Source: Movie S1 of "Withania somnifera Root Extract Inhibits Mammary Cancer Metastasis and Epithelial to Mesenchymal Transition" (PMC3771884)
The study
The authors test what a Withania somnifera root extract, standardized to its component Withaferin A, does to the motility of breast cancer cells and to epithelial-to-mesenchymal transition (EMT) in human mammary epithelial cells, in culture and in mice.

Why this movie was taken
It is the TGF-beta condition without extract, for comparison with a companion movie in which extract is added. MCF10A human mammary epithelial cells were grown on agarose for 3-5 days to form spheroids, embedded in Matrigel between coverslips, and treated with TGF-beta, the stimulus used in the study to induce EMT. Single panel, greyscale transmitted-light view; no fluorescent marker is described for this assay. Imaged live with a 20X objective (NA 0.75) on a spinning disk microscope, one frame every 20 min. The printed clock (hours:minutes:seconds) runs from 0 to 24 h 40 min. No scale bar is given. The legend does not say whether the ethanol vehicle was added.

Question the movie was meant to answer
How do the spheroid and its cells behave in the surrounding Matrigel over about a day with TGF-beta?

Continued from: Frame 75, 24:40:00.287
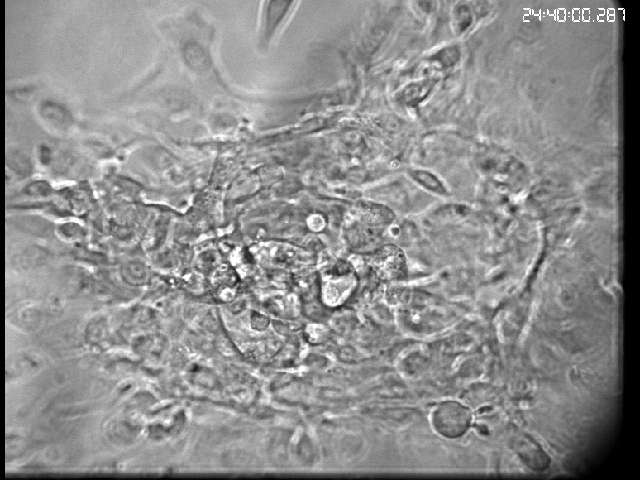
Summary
MCF10A spheroids balance E-cadherin-based cohesion, known from other work, against integrin grip and actomyosin traction on Matrigel. At 0:00 cohesion dominated: the cluster was compact and smooth-edged, and it rounded up over the first two hours. The first clear cell-sized extension appeared at about 3:40. From 5 to 10 h, cells emerged singly and in file as spindles, moving in bursts with pauses and reversals. Broad sheets spread from the shoulders by 9:20, when the footprint had roughly doubled. One cell that detached at about 10 h moved back and forth at the field edge and had probably touched the margin again by 12:40.

By 16:00 the spheroid had flattened into a connected sheet, merging with the smaller cluster around a refractile, probably dying core. A shoulder-tip spindle broke free by 18:00 and another cell separated at about 19:20. Taut, cable-like edges suggest actomyosin tension. Cells divided at about 14:20 and 22:20 and probably 23:00, so proliferation had not stopped. By 24:40 the sheet was loosening into cords and gaps.

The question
With TGF-beta, the spheroid did not stay intact. It went from a compact cluster (0:00) through first protrusion (3:40) and radiating spindles with sheets (9:20) to a broad, flattened sheet (15:59) that partly dispersed (24:40). Most cells moved collectively and few clearly escaped.

The movie answers the descriptive question clearly for this one spheroid, but only partly for three-dimensional invasion, because the flatness could reflect spreading along a coverslip. It cannot show that TGF-beta caused the behaviour, since there is no untreated control here, nor prove EMT without markers. In the companion movie, a spheroid given TGF-beta plus extract stayed compact to 23:20, with rounded and bleb-like surface bodies but no spreading sheet. That fits suppressed spreading, but reduced viability, embedding depth or spheroid differences could contribute, and the vehicle is not stated here. Mixed cohesion and escape fits partial EMT or ordinary epithelial spreading.

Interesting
1. The lone body and smaller cluster moved toward the spheroid from opposite sides (by 13:40). Later a small dark body, the compacted remnant of a migrating cell near the smaller cluster, was carried inward by several cell diameters while the core barely shifted. Cells may be pulling on shared matrix or bridging strands, or carrying the remnant as they move. I am fairly confident in cell-generated motion, less so in its route. Bead tracking with blebbistatin, or laser-cutting the strands, would test this.

2. The refractile core condensed by 16:00, fragmented by 20:20, and ended beside enlarged, vesicle-filled cells. Inner cells may have died and been engulfed by neighbours. Confidence is low to moderate, as degeneration looks similar. Caspase and membrane-integrity dyes plus pH-sensitive labelling of dead cells would distinguish these.

3. Cells repeatedly rounded and re-extended, and one stayed round for over six hours, whereas each visible division took about an hour. Rounding therefore mixes mitoses with probable adhesion resets, and prolonged rounding may reflect detachment or arrest. Confidence is moderate. Histone and cell-cycle reporters with faster imaging would separate these.

